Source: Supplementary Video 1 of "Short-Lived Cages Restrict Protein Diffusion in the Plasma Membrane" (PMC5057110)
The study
The authors label the single-pass transmembrane protein CD93 on living cells, follow single molecules, and analyse how they move. They use human monocytes (endogenous CD93) and Chinese Hamster Ovary (CHO) cells expressing human CD93-GFP.

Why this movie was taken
It illustrates the tracking and moment scaling spectrum analysis, which sorts molecules into freely diffusing and confined. CD93 is labelled at low density with a primary antibody and Cy3-Fab fragments; grey spots are the Cy3 signal. The cell type is not stated for this file, and no drug treatment is mentioned. Left panel: fluorescence recording. Right panel: the same field with red and green tracks overlaid; the colour key is not given, but the colours probably mark the two motion classes. Methods: widefield, 37 °C, focused on the side of the cell touching the coverslip, 10 frames per second for 30 s. No clock is printed and the file's playback rate may differ. The scale bar (right panel) has no stated length.

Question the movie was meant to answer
How do individual CD93 molecules move in the plasma membrane, and do they differ in their motion?

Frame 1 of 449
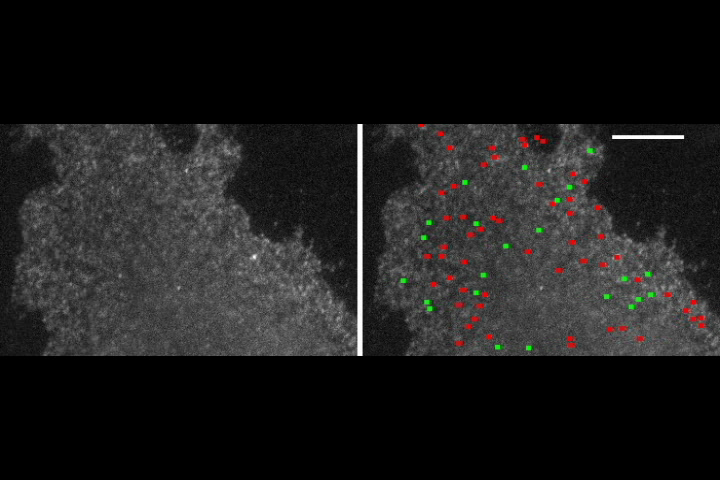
CD93 is a glycoprotein that crosses the plasma membrane once, with a large lectin-like and EGF-like outer portion and a short cytoplasmic tail. The bilayer is fluid, so thermal motion should carry each molecule sideways. In other cells, cortical actin just beneath the membrane transiently fences in some membrane proteins [PMC5500227], and anchored proteins or binding partners can also slow or corral them. For CD93, the tail's reported binding to the membrane-actin linker moesin [PMC6852297] is one possible tether. The experiment asks whether individual CD93 molecules roam freely or stay confined, with sparse Cy3-Fab labelling making single molecules traceable.

At the start, the cell is broadly spread on the coverslip, with an irregular, lobed margin and small protrusions. CD93 is present throughout the visible lower membrane as fine, dim speckles over a diffuse haze that is probably partly out-of-focus signal. The few much brighter spots may be several labels close together. Molecules marked as two classes, probably confined and free, lie intermingled, often as close neighbours, and one class outnumbers the other by about two and a half to one. Neither class occupies a membrane territory of its own, although few tracks start in the lower central area. Two members of the commoner class lie in the dark, apparently cell-free notch at the upper margin, so they are probably label on bare coverslip rather than CD93 in this membrane. The classes come from whole trajectories, so this frame gives only positions and no motion.

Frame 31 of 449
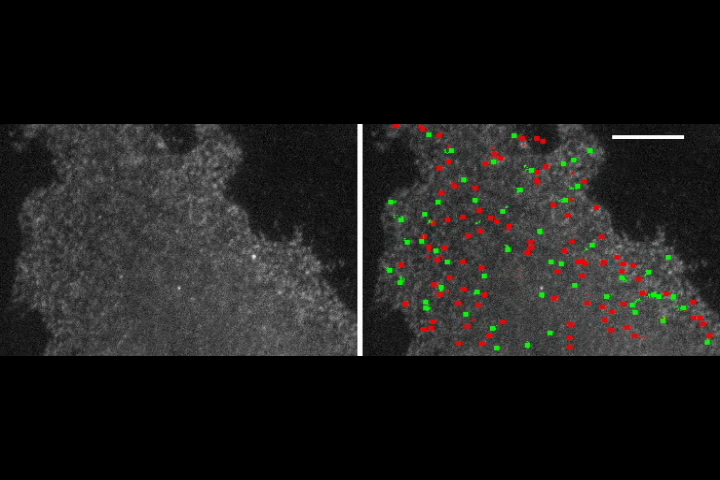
CD93 molecules in this membrane now differ visibly in mobility. Many hold nearly the same position across the interval, with only small jitter that localisation error could largely explain. A minority wander, such as several near the right margin and one near the left edge whose early drift later stops. The cell outline and brightest spots barely move, so whole-cell movement does not account for the difference. The two marked classes separate as confined and free motion should: as the time lag lengthens from about a tenth of a second to a second, mean squared displacement grows roughly fourfold in the scarcer class but only about one and a half times in the commoner one. The commoner class is therefore very probably the confined one, although several free-class molecules also move little so far.

Stationary and wandering molecules remain close neighbours, which fits local tethers or small actin-bounded corrals better than large separate domains; neither is visible here. Newly detected molecules join both classes, but the free class disproportionately, lowering the earlier excess to about 1.6 to one. These added tracks do not by themselves indicate more CD93 at the surface.

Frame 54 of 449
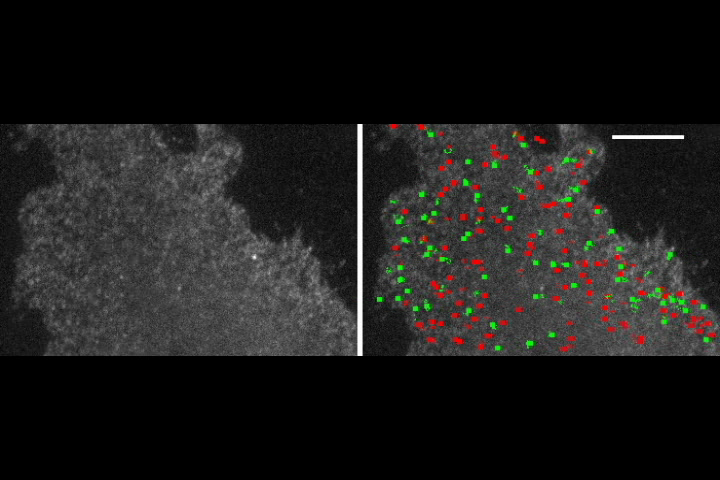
CD93 keeps moving in two ways, and the longer trails show the free class behaving like a random walk. Several of these molecules drift, double back and loop over their own paths, including one in the left half of the cell that edges sideways and leaves a curled trail. This fits thermal diffusion better than motor-driven transport, which would usually give straighter runs. Most probably confined molecules add only compact, overlapping steps, while the cell margin and the brightest spot stay put.

In a few places, such as the upper lobe, trails of both classes now overlap. At this resolution they share a small patch, so confinement may depend on each molecule's partners or short-lived corrals rather than on fixed membrane zones. However, one molecule lost and re-detected could also give two tracks.

Some tracks end, leaving only trails, while others begin nearby. Cy3 bleaching, blinking or label loss could explain the endings; internalisation cannot be inferred from them.

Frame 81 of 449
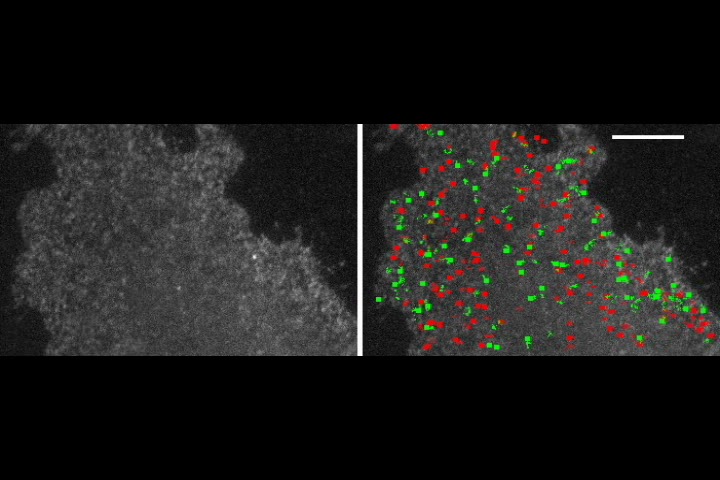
CD93's free class is proving to be free rather than fast. Many of these molecules add turns and back-steps yet stay close to where they were first tracked, and only a few spread into longer trails, mainly near the right-hand margin. Moment scaling asks how displacement grows with time, so a slow molecule can still count as unconfined. Crowding by neighbouring proteins, drag on CD93's bulky outer portion, or brief contacts with cortical actin could each slow it. Several probably confined molecules hold the same spot throughout this interval, which a lasting tether or tight corral would explain.

In the left half of the cell, free-class tracks repeatedly end and restart within one small patch. Blinking and re-detection of one or two molecules could explain this as well as successive visitors, so these restarts do not establish a binding hotspot. The cell margin barely shifts, and the classes remain intermingled. The accumulating trails record past positions, not added CD93.

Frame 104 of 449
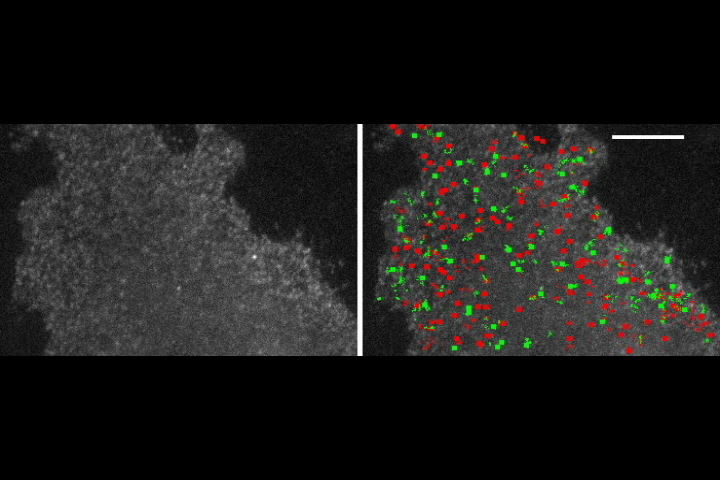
CD93 continues to show two kinds of mobility side by side, with no sign of a cell-wide shift. In the left half of the cell, many probably confined molecules stay within a spot's width throughout this interval, so whatever holds them, perhaps a cytoskeletal tether or a tight corral, outlasts it. Nearby free-class molecules add a few irregular steps.

One sequence there is informative: a free-class track ends, leaving a short trail, and soon afterwards a probably confined track begins at the trail's tip. A wandering CD93 may have been captured there after its Cy3 blinked, but a different molecule could have appeared at the same place. Because each track gets a single class, a real switch would be hidden if the track broke at that moment.

The cell margin stays put, so the substrate-facing membrane is a stable reference for these movements.

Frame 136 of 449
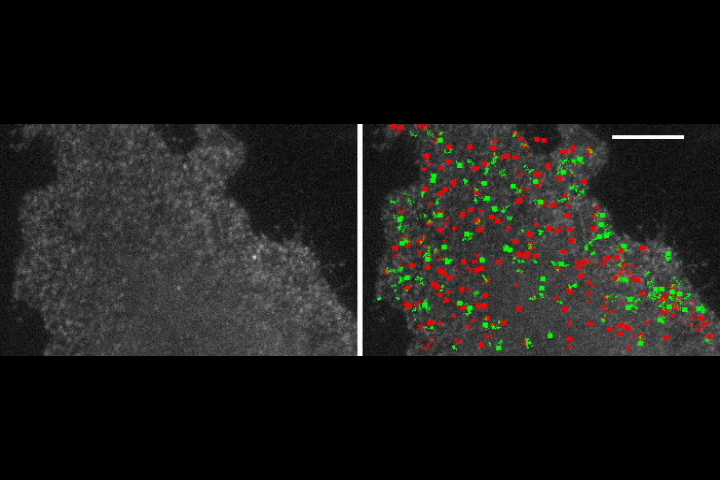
CD93's two mobility classes persist, and slow movement is not limited to the probably confined one. In the left half of the cell, several probably confined molecules still hold their spots, suggesting restraints that outlast this interval. Nearby, though, some free-class tracks also spend the whole interval within little more than a spot's width, one beside a trail left by the other class. Slow diffusion or a pause within a longer free trajectory could explain that, since the label describes the whole track.

Close by, a brief probably confined track appears between two free-class tracks, then ends while one neighbour continues. Transient trapping is possible, but so are a separate molecule or blinking. Such mixed sequences weaken the earlier capture interpretation.

Free-class trails have lengthened along the concave right margin, so CD93 there explores membrane close to the edge. The margin itself is steady, making cell movement an unlikely cause. The lower central membrane gains a few tracks but remains sparsely sampled.

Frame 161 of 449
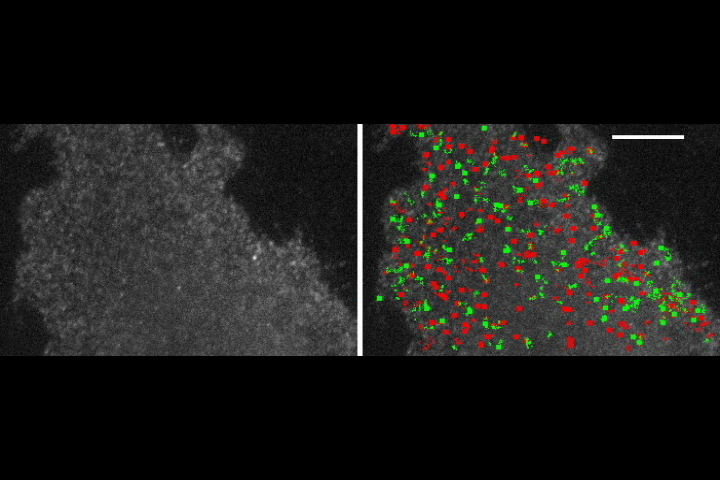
CD93's free class is still spreading slowly and irregularly while much of the probably confined class stays fixed. In the upper membrane, one free-class molecule shifts by one to two spot widths and then its track ends, leaving a short crooked trail. Nearby, a close pair and a single probably confined molecule hold their positions throughout. Neighbours sharing the same membrane and temperature can therefore differ in mobility, which points to local restraint, perhaps tethering or a tight corral, rather than a difference in bilayer fluidity across the cell.

Another free-class molecule also barely leaves its spot, so displacement over one short interval still cannot sort individual molecules reliably.

Several free-class tracks end as others begin, two of them close beside molecules already being followed. Such arrivals could be encounters or newly detected Cy3, and do not show CD93 clustering. The steady cell margin still argues against whole-cell movement as the cause.

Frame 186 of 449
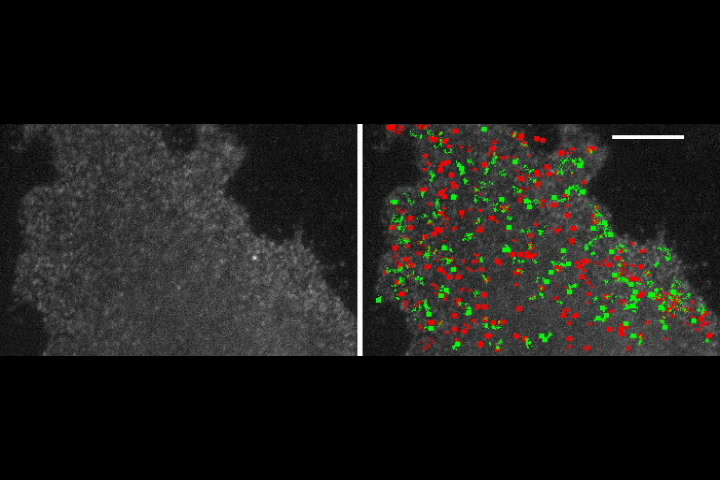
CD93's mobility still varies molecule by molecule, with no cell-wide change. In the upper membrane, a short row of probably confined tracks ends, and free-class tracks soon start at and beside its trail, one of them lasting to the end. This is the reverse of the earlier free-to-confined sequence. Release from a tether or opening of a corral could produce it, but so could new molecules entering the same patch or Cy3 blinking, and each track carries only one class.

Further down, a tight row of probably confined molecules gains tracks and holds its place, perhaps along a shared cortical actin boundary, though no actin is visible. Two free-class molecules in the upper left draw together until their markers overlap, which random encounters can explain without binding. Other free-class molecules scarcely leave a spot's width, so the label still does not mean fast movement. The margin remains steady.

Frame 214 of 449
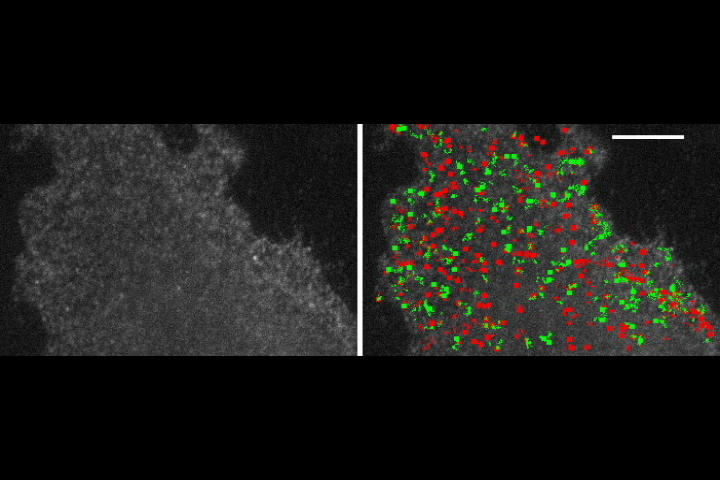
CD93 keeps its two kinds of mobility, with no cell-wide change in motion. In the lower left part of the cell, two free-class molecules repeatedly come close, overlap and separate while staying within a small patch. Chance encounters between slow neighbours would do this. It argues against a lasting complex between them, although a broken or swapped track could mimic it. Nearby, a side-by-side pair of probably confined molecules holds its place throughout, as does the tight row above it, so their restraint again outlasts the interval.

Near the right margin, several probably confined tracks now lie in a row beside accumulated free-class trails. Free and restrained CD93 therefore share this edge membrane, which weakens any idea that the edge itself sets the motion class.

The label itself is fading: the cell's overall Cy3 signal is down by roughly a sixth since the start and the brightest spot near that margin by about a third, as gradual bleaching predicts. That spot's gradual loss fits several labels sharing it. Late in the interval it dips further, by about a fifth, while staying in place. Blinking of some labels, slight defocus or more bleaching could each cause that dip. The cell margin is unchanged.

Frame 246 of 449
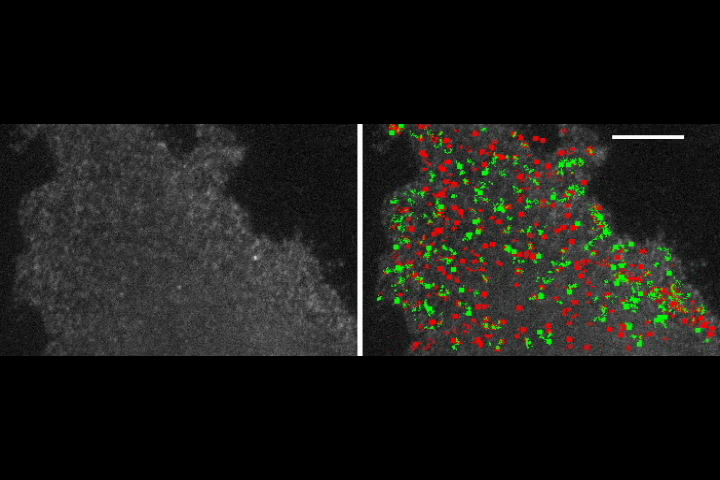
CD93 shows the same split in mobility, and confinement now looks more persistent than individual tracks suggest. In the lower left of the cell, the side-by-side probably confined pair holds its place throughout. To its right, a single confined track ends and a same-class track later starts on its trail. A stationary molecule that blinked would do this, though another could have arrived.

The tight confined row above loses and regains tracks but stays put. A free-class molecule lingers at one end and another appears at the other, so any restraint there, perhaps a short-lived corral or a tether, need not hold every CD93 nearby. Of the two free-class neighbours that kept meeting, one track ends early in the interval and the other later on, both within their shared patch. Their parting is therefore not seen, and whether they would have separated stays open.

The brightest spot near the right margin regains the level it had before its recent dip, so the dip was reversible and fits blinking or a slight focus change. It remains well below its brightness at the start, as does the cell as a whole, so gradual Cy3 bleaching continues beneath it. The margin is steady.

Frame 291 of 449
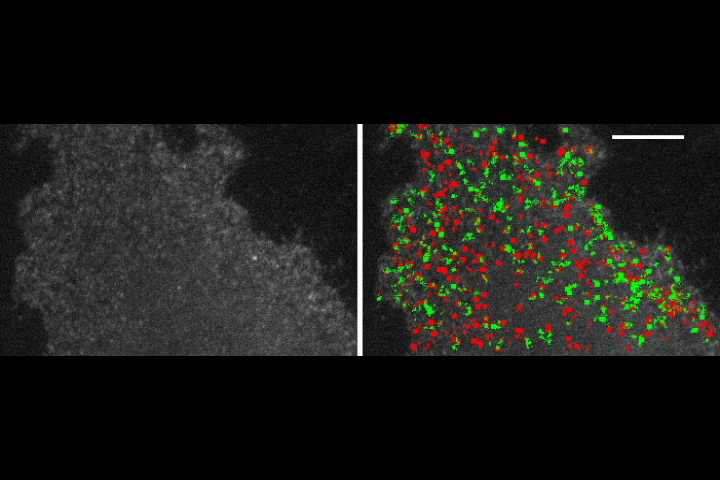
CD93's free class keeps exploring mostly small, separate patches, with no cell-wide change in mobility. In the upper membrane, a newly detected free-class molecule beside probably confined neighbours wanders a few spot widths, reverses, and leaves an irregular trail that reaches older free-class trails. Thermal diffusion explains these turns better than directed transport. Further down, free-class tracks stay within one dense patch throughout the interval. Slow diffusion would do this, but so could a corral that briefly holds molecules whose whole trajectories still score as free.

Another free-class track nearby starts and soon ends, leaving only a compact trail. Lost Cy3 signal therefore probably limits how far each molecule can be followed, so patch size need not equal the area CD93 can reach, and such short tracks are weak evidence for either class.

Several probably confined molecules hold their places, and the steady margin again argues against whole-cell movement.

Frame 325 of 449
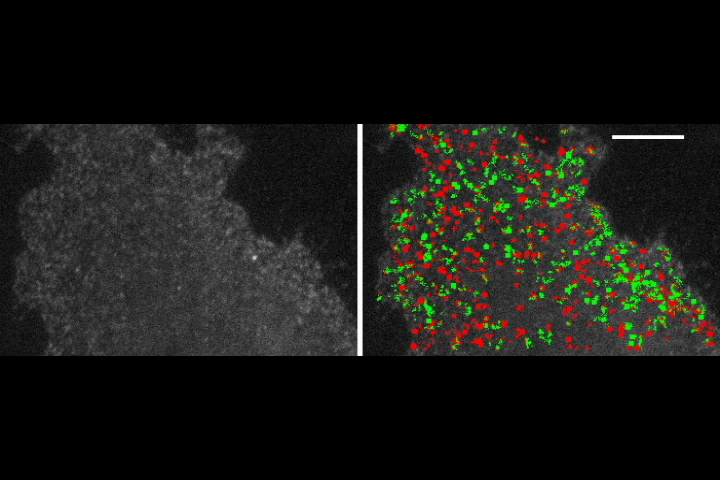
CD93's two mobility classes remain interleaved, and one small site shows why a single place need not impose one kind of motion. In the upper left membrane, a probably confined molecule at the end of a tight group, held at the same spot since the recording began, loses its track partway through the interval. As it does so, two free-class markers appear, one beside the spot and one on it, and both are still there at the end, jittering by a fraction of a spot's width. Release from a tether or opening of a corral would look like this, but so would swapped track identities or Cy3 blinking when a neighbour arrives, so release is not shown.

To the right, another newly detected free-class molecule hardly moves at first, then steps a few spot widths away from older trails. Such uneven progress is expected of random diffusion and could also reflect a brief pause in a corral. Below it, free-class tracks still fill the same dense patch, while several probably confined molecules hold their places, including one lone molecule low in this region. The cell margin and brightest spot stay fixed.

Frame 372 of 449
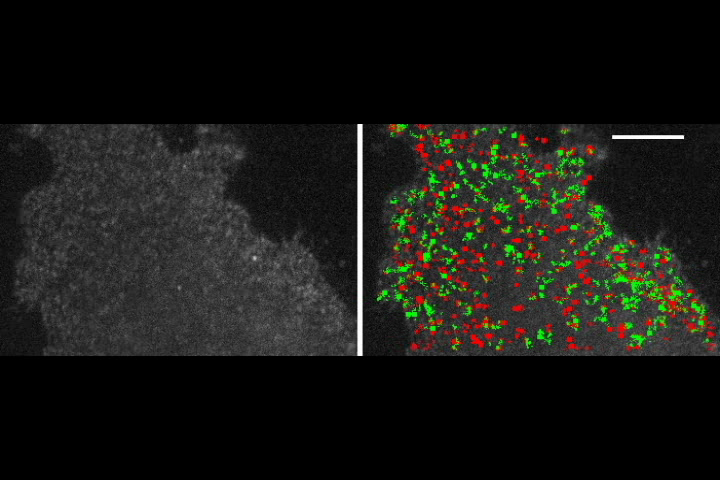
CD93 still divides into wandering and restrained molecules, with no cell-wide shift in motion late in the recording. Near the lower left margin, free-class tracks appear in membrane with few earlier trails, and two end up side by side. Diffusion from adjacent membrane could bring them there, as could Cy3 recovering from a dark state. Their closeness does not show that CD93 binds CD93.

A little further in, a probably confined molecule beside a long free-class trail is lost for about a second, then a same-class track resumes at the same spot and lasts to the end of the interval. A restrained molecule that blinked is the simplest reading, though a second could have arrived. Whatever restrains it, perhaps a cytoskeletal tether, evidently has not kept other CD93 molecules out of the adjoining membrane.

Toward the cell centre, free-class tracks keep filling a compact patch, but late on one marker lies a spot width or two beyond its earlier bulk. If this is one of the patch's molecules, slow diffusion or a leaky corral would fit better than a permanent enclosure; a newly detected neighbour is equally possible. The cell margin and brightest spot stay in place.

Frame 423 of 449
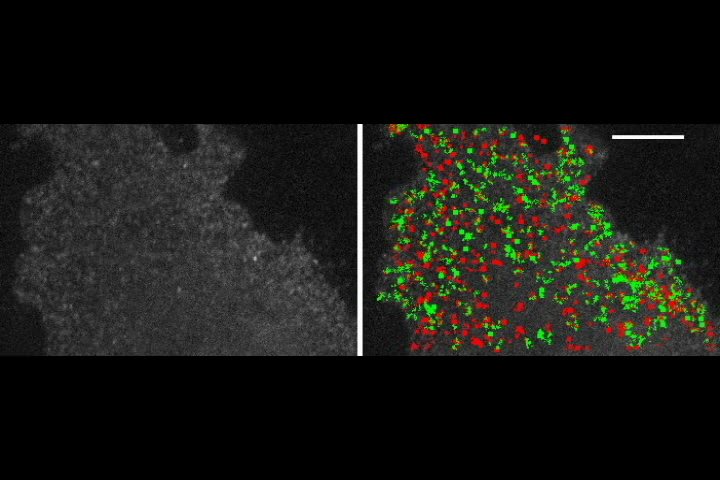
CD93 keeps both mobility classes as the recording nears its end, but the followed population has changed: the confined class, once well in excess, now barely outnumbers the free class. Both classes have been gaining tracks at similar rates, while losses of long-followed confined molecules are not fully replaced. The cell's Cy3 signal has also dropped by about a third since the start, so bleaching is the likely reason, and release from confinement need not be invoked.

Near the lower left margin, the two free-class molecules that lay side by side move a spot width or so apart before their tracks end. Independent diffusion predicts such a parting, so it weakens any suggestion of a stable complex between them.

Further in, a free-class molecule remains within about a spot's width throughout the interval, and a second appears beside it and also lingers. Above them, several newly detected free-class molecules likewise move little, so these segments alone look much like confinement. Slow diffusion, or a brief stay in a loose corral, could explain this within trajectories still scored as free.

Nearby, one probably confined molecule holds its place for most of the interval before its track ends. Bleaching or blinking can account for that loss without internalisation. The cell margin and brightest spot stay in place.

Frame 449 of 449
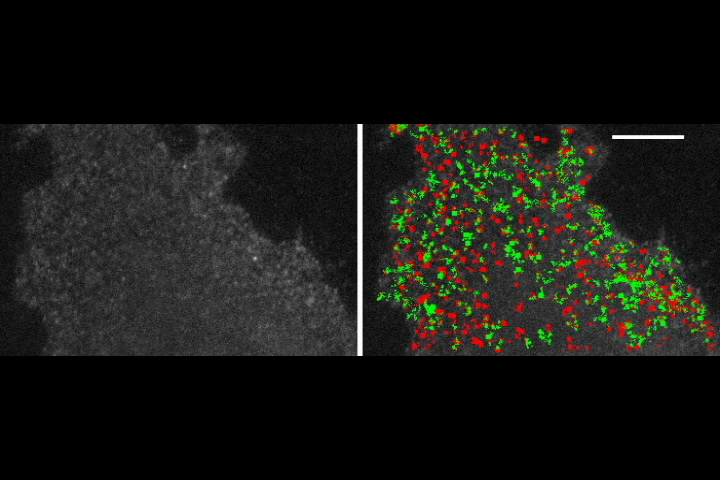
CD93 ends the recording with wandering and restrained molecules still side by side, but far fewer are being followed: tracks keep ending at their usual rate while hardly any begin, so the number falls by nearly half in this last interval. The membrane's signal dims only gradually, so this is probably not a sudden loss of CD93. Trajectories starting this late may simply be too short to classify.

In the upper membrane, a row of probably confined molecules holds its place throughout, while just above it a free-class molecule shifts by about a spot's width toward a confined neighbour's position after that neighbour's track ends. Opening of a shared corral could allow this, but so could Cy3 loss followed by ordinary diffusion or a swapped identity. The two confined-class spots in the notch at the upper margin are where they were at the start, as label stuck to bare coverslip would be, so not every confined track need be restrained CD93.

Overall, the movie supports real differences in CD93 mobility within one steady membrane. Their close mixing favours restraint on a molecular or very local scale, perhaps cortical actin, moesin tethering or crowding. Separating these would need perturbation, for example of actin, and the trails alone cannot prove switching between classes.

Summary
CD93 crosses the plasma membrane once, so thermal motion should carry it sideways through the fluid bilayer unless partners, crowding or cortical actin restrain it. Sparse Cy3-Fab labelling follows this one molecule at a time. The file holds about 300 distinct images, which matches the whole 30 s recording at 10 frames per second, so frames 104, 186 and 325 fall near 7, 12 and 22 s. At frame 1, probably confined molecules outnumbered probably free ones by about two and a half to one. By frame 31, many held their positions while a minority wandered, and added tracks narrowed that ratio to about 1.6; by frame 423 it was near one to one. From frame 54 on, wandering molecules turned back and looped, as diffusion predicts, although many explored only small patches. Many restrained molecules held their positions through whole intervals, one site near the concave right margin stayed marked as confined for the entire 30 s, and another lasted until about frame 314. The cell margin barely moved, so cell movement does not explain the difference. The cell's Cy3 signal faded by about a third, as bleaching predicts, and tracks repeatedly ended and restarted, consistent with bleaching, blinking or failed linking. After frame 423 few tracks began and the number followed fell by nearly half, probably because late trajectories are too short to classify. Accumulating trails record past positions, not added CD93.

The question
The movie answers partly. CD93 molecules do differ: some jitter around one position while others take irregular, turning paths, often as close neighbours (frames 31, 54, 104 and 161). Followed from the overlay, free-class molecules increase their mean squared displacement about sixfold between 0.1 and 2 s, whereas confined-class molecules increase theirs only about twofold and then level off. That supports the inferred colour key and heterogeneous mobility within one membrane, although the classes were themselves defined from motion. It does not give diffusion coefficients, corral sizes or reliable class fractions, because the scale bar has no stated length and many tracks are short. Several probably free molecules barely moved (frames 136 and 423), so single tracks cannot be sorted by eye. Localisation error could account for much of the confined jitter, and two confined-class spots lie in a notch that appears cell-free, so some confined tracks may be label stuck to the coverslip. The cause of restraint is not shown, nor is switching between classes.

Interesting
First, the lower central membrane stays sparsely tracked to frame 449, with about half the track density of the left part of the cell. Its average brightness is similar but its spots stand out less, so haze and focus may hinder detection there, though fewer or less accessible CD93 molecules remain possible. The pattern is clear, its cause is not. TIRF of CD93-GFP alongside Cy3 would help, if these are CHO cells.

Second, some sites carry tracks of both classes in sequence, free then confined (frame 104) or confined then free (frames 186 and 325). CD93 may be briefly captured and released, but blinking or identity swaps fit equally well, so confidence is low. Longer tracks with a photostable dye, segmented for changes in motion, could test this. Actin disruption or a CD93 tail mutant that cannot bind moesin could then probe the mechanism.

Third, some probably free molecules linger in compact, repeatedly visited patches (frames 291 to 372). Leaky corrals or slow diffusion could explain this, with moderate confidence in the pattern and low confidence in the cause. Faster imaging with an actin marker, compared against simulated diffusion, could distinguish them.

